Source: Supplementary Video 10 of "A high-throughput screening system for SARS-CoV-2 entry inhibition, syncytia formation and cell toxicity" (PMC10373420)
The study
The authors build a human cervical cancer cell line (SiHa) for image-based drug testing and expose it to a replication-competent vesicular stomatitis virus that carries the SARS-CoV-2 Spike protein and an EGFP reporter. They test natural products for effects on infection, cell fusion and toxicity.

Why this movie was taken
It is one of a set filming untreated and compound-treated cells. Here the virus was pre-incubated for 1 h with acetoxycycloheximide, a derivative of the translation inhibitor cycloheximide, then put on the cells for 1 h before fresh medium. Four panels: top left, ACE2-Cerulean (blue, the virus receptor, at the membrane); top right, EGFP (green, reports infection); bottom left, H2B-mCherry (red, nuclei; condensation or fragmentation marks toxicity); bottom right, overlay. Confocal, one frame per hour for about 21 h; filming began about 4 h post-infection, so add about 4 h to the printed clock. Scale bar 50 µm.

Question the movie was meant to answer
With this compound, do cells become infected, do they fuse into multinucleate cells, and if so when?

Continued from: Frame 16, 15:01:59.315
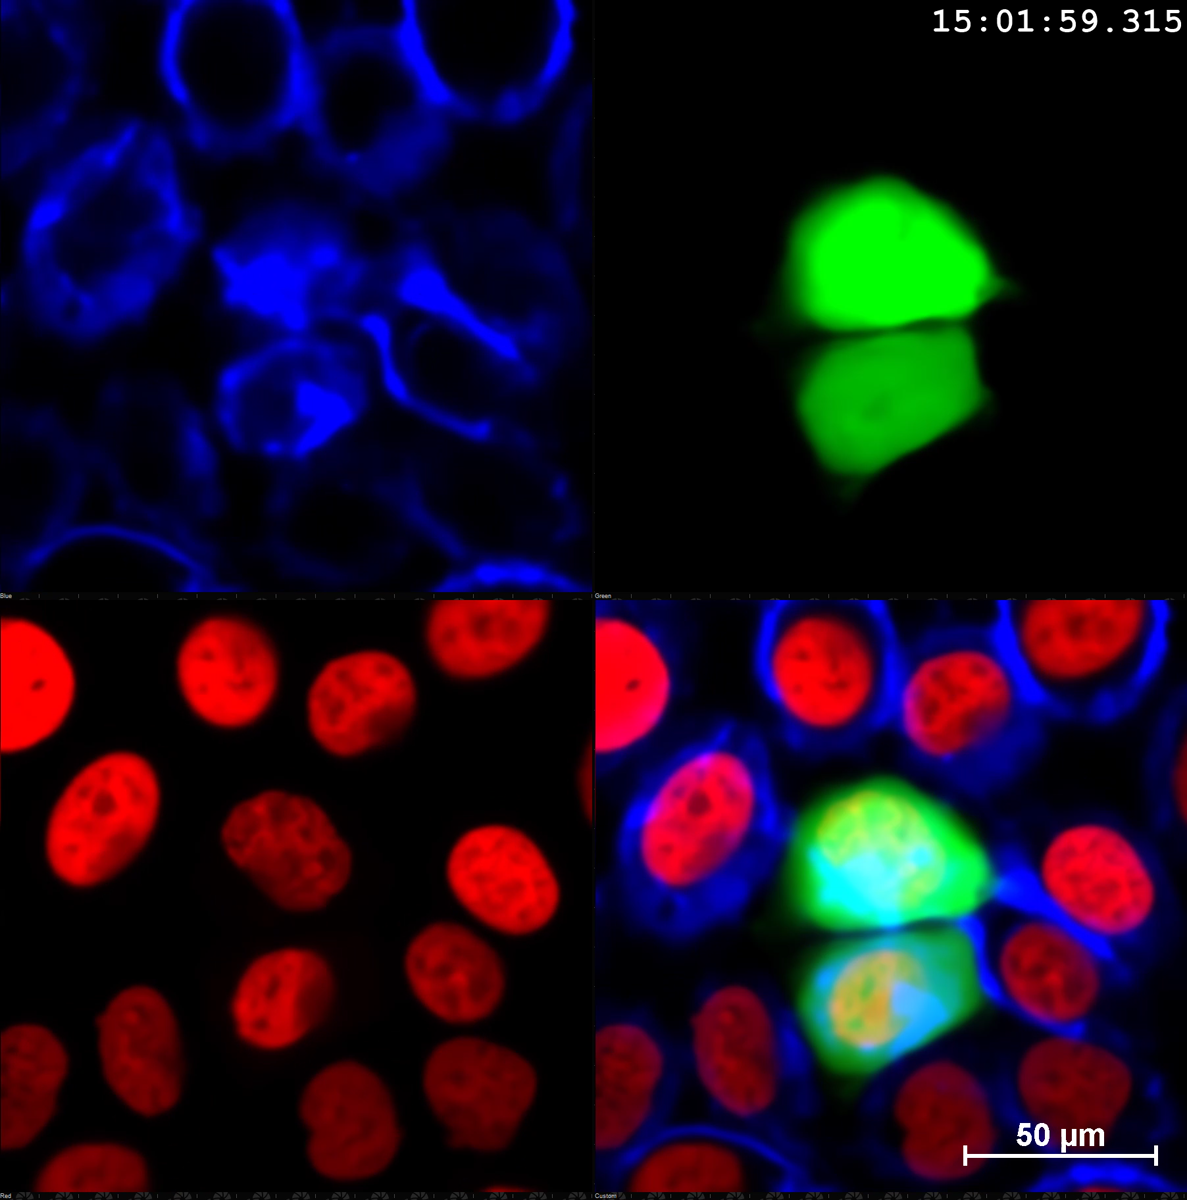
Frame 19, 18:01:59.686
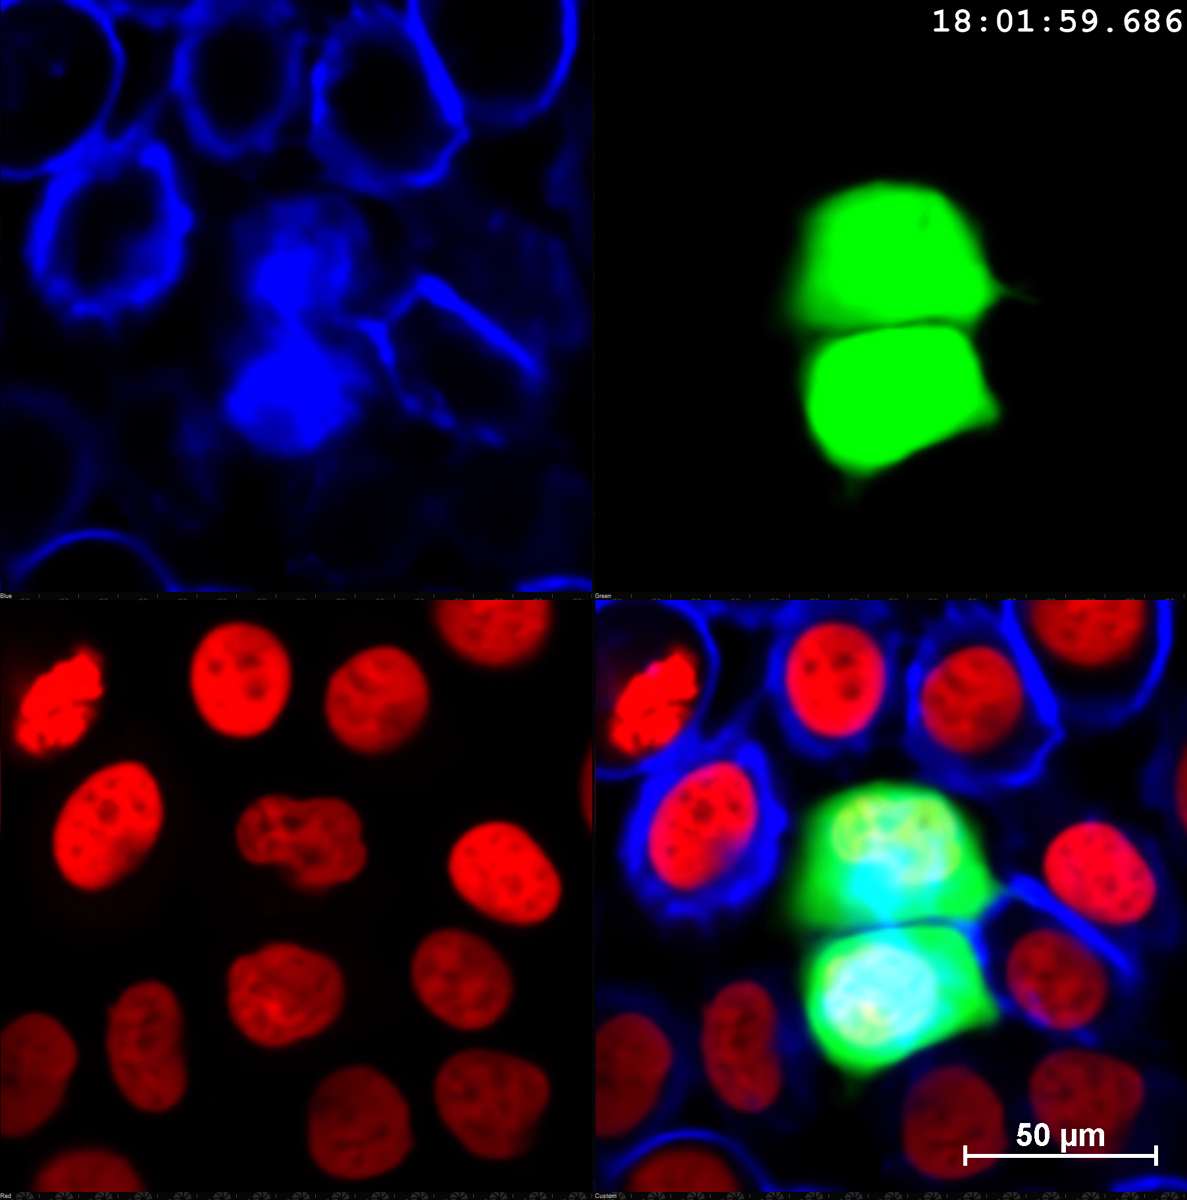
The infected pair has reached heavy viral expression without evident fusion by about 22 h post-infection. The lower cell's EGFP climbs hour by hour, with no jump, until both cells saturate the display and their levels can no longer be compared. The gradual rise and the persistent dark seam still favour separate cytoplasms, each with one nucleus.

ACE2 nevertheless begins to span the contact. First small pillars, then a narrow neck of ACE2 join the two juxtanuclear masses across the seam. This could be receptor held by Spike in a tight contact, or the first membrane bridge; the EGFP seam remains visible there, so an open pore is not shown. In other Spike and ACE2 cell pairs, receptor clusters at the contact before the contents mix [PMC10507024].

ACE2 in the lower cell spreads from its side mass across the nucleus, probably as receptor-laden membranes pile above or below it, and its nucleus regains a broad, rounded profile. The upper nucleus becomes deeply lobed around its own ACE2 cluster but stays continuous, suggesting deformation rather than apoptotic fragmentation.

The right-hand neighbours remain EGFP-negative despite dense ACE2 at their borders, so receptor and apparent contact are not sufficient for visible infection or fusion here.

A third uninfected cell, at the upper left, goes from a smooth nucleus to a ragged metaphase-like plate within an hour, inside a rounded ACE2 outline. Proliferation therefore continues.

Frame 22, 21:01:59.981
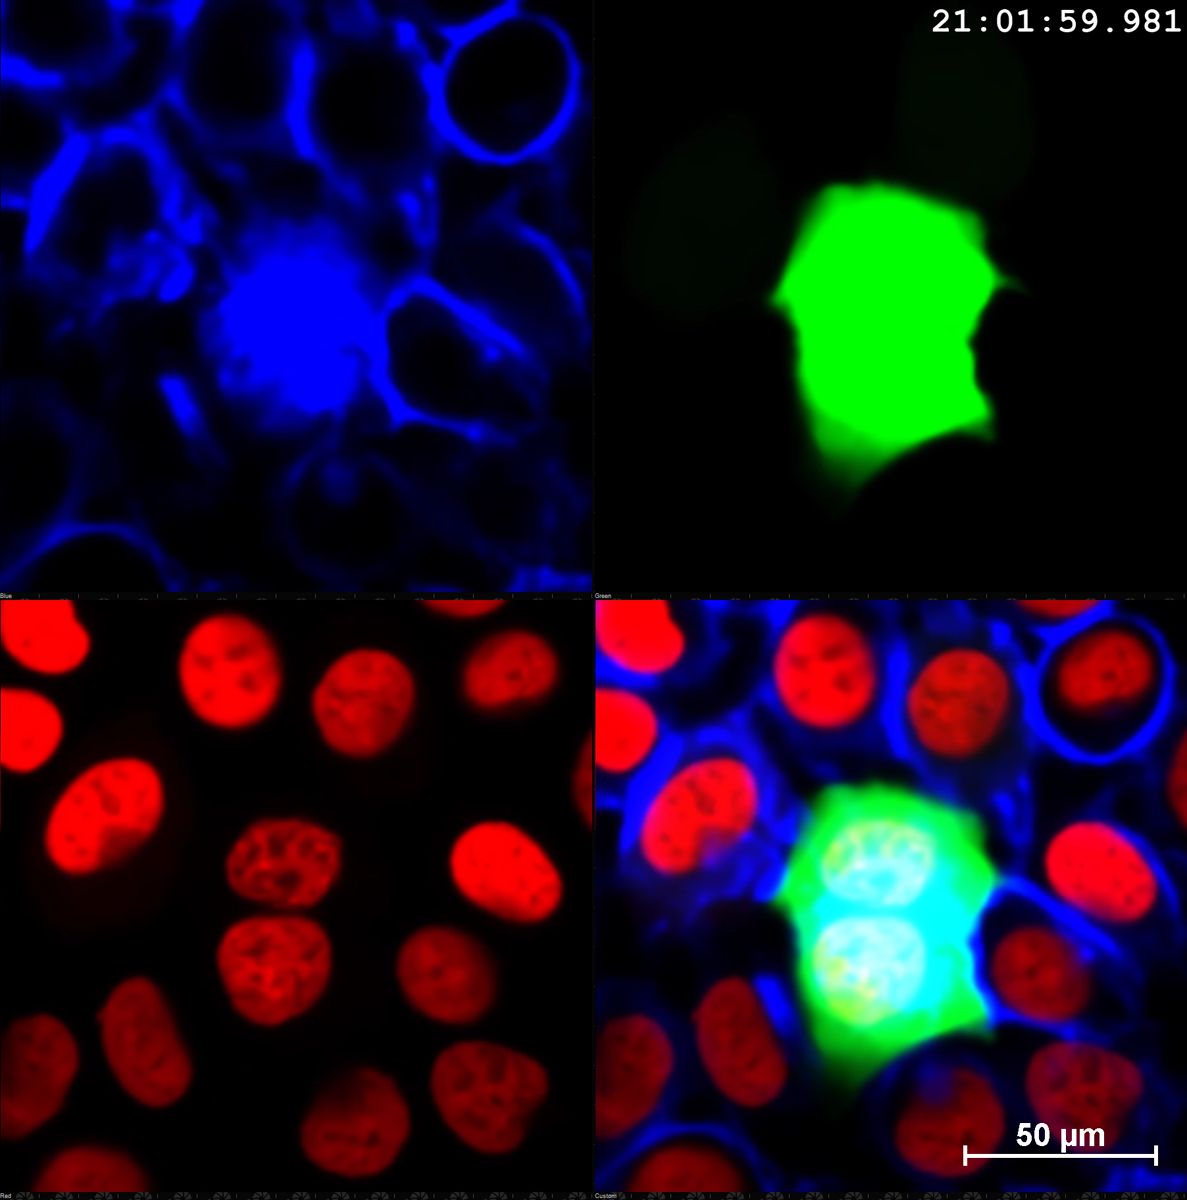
The infected pair has fused into a two-nucleus syncytium. Within one hour, by about 23 h post-infection, most of the dark seam between the cells is lost; its last notch closes over the next two hours. EGFP saturation could mask a thin boundary, but the nuclei, about 40 µm apart before the seam is lost, draw in to about 35, 30 and then 26 µm, and ACE2 pools into one central mass. This mass leaves the EGFP-filled margins poor in ACE2, so it is unlikely to be spillover of EGFP light. Probably surface Spike engaged residual ACE2 at the contact, opening pores that widened until the cytoplasms and internal membranes mixed. The upper nucleus loses its lobes and rounds up, supporting deformation rather than apoptosis; both nuclei keep coarse chromatin and do not fragment.

Two ACE2-rich neighbours, left and above, become very faintly EGFP-positive between about 24 and 25 h, suggesting new infections, though a tiny leak is possible. The left one's ACE2 crumples into clumps facing the syncytium. The right-hand neighbour remains separate and EGFP-negative.

The upper-left mitosis yields two nuclei, and an upper-right cell enters and apparently completes division. Thus infection, fusion and proliferation all proceed; this one field cannot assign the timing of any of them to acetoxycycloheximide.

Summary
SiHa cells supply ACE2 as the virus's receptor. Once Spike mediates entry, viral transcription and host ribosomes yield EGFP and presumably new Spike, which can fuse neighbours. Times are post-infection. Cells stayed EGFP-dark at 4 and 7 h; one became faintly positive by 10 h and brightened. Its lower neighbour, very faint at 13 h and clearly positive by 16 h, followed the same rise about 3 h behind, with a dark seam between them. ACE2 left the rim of each infected cell and collected beside its nucleus, first in the upper cell, then by 19 h in the lower. A narrow neck of ACE2 joined the two masses across the seam by 22 h. The pair fused by about 23 h, and by 25 h the ACE2 formed one central mass and the nuclei had closed from about 40 to 26 µm apart. Two more neighbours were then very faintly EGFP-positive. Meanwhile EGFP-negative cells divided, with separating chromosomes at 10 and 16 h and later mitoses, and no nucleus fragmented. Any translation block was therefore incomplete, reversible or confined to some cells.

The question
Yes: cells became infected, and two fused. Infection is clear at clock 12 (16 h), having begun faintly at clock 6 (10 h). The seam persists at clock 18 (22 h); most of it was lost by clock 19 (23 h), and clock 21 (25 h) shows two nuclei in one EGFP-filled body with pooled ACE2. EGFP saturation could hide a thin boundary, so the converging nuclei and shared ACE2 mass are important support. The movie answers its descriptive question clearly for this field, with hourly precision. It only partly informs drug action. In the study's untreated control movie EGFP was just detectable by about 7 h and a multinucleate body had formed by about 12 h, so this field ran later. But in another untreated movie, filmed from 1 h, a cell that was EGFP-positive by about 4 h merged with its neighbours only at about 19 h. With such spread, and possibly different display settings, one small field cannot show that acetoxycycloheximide delayed or reduced infection or fusion. No obvious nuclear toxicity appeared.

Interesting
First, ACE2 moved into a juxtanuclear mass in each infected cell before fusion. It is not specific to the drug: infected cells in one untreated movie also gathered ACE2 into internal clumps, whereas the early-fusing untreated syncytium kept an ACE2 rim. Newly made Spike may trap receptor inside the cell, as when co-expressed Spike sends ACE2 to lysosomes [PMC10816870], sparing the surface and delaying fusion. The relocation is clear, the cause a guess. Organelle markers, Spike staining and a Spike that cannot bind ACE2 would test it.

Second, the pair stayed apart for about seven hours after both were clearly expressing EGFP, and ACE2-rich right-hand neighbours never visibly fused. An ACE2 neck crossed the contact before the seam was lost, and could be a Spike contact or the first membrane bridge. Surface Spike, protease activation or remaining surface ACE2 may set a threshold. The delay is fairly certain, its cause is not. Surface Spike imaging, protease inhibitors and an independent cytoplasmic dye would help.

Third, the infected nuclei were deformed around ACE2 clusters, and the lobed upper one rounded up after fusion. Its chromatin coarsened from about 16 h, well before fusion, so fusion did not start that change. Mechanical indentation is likely, while the coarsening could reflect viral shutoff or early stress. Three-dimensional imaging with lamin, nascent-RNA and caspase labels would separate these.

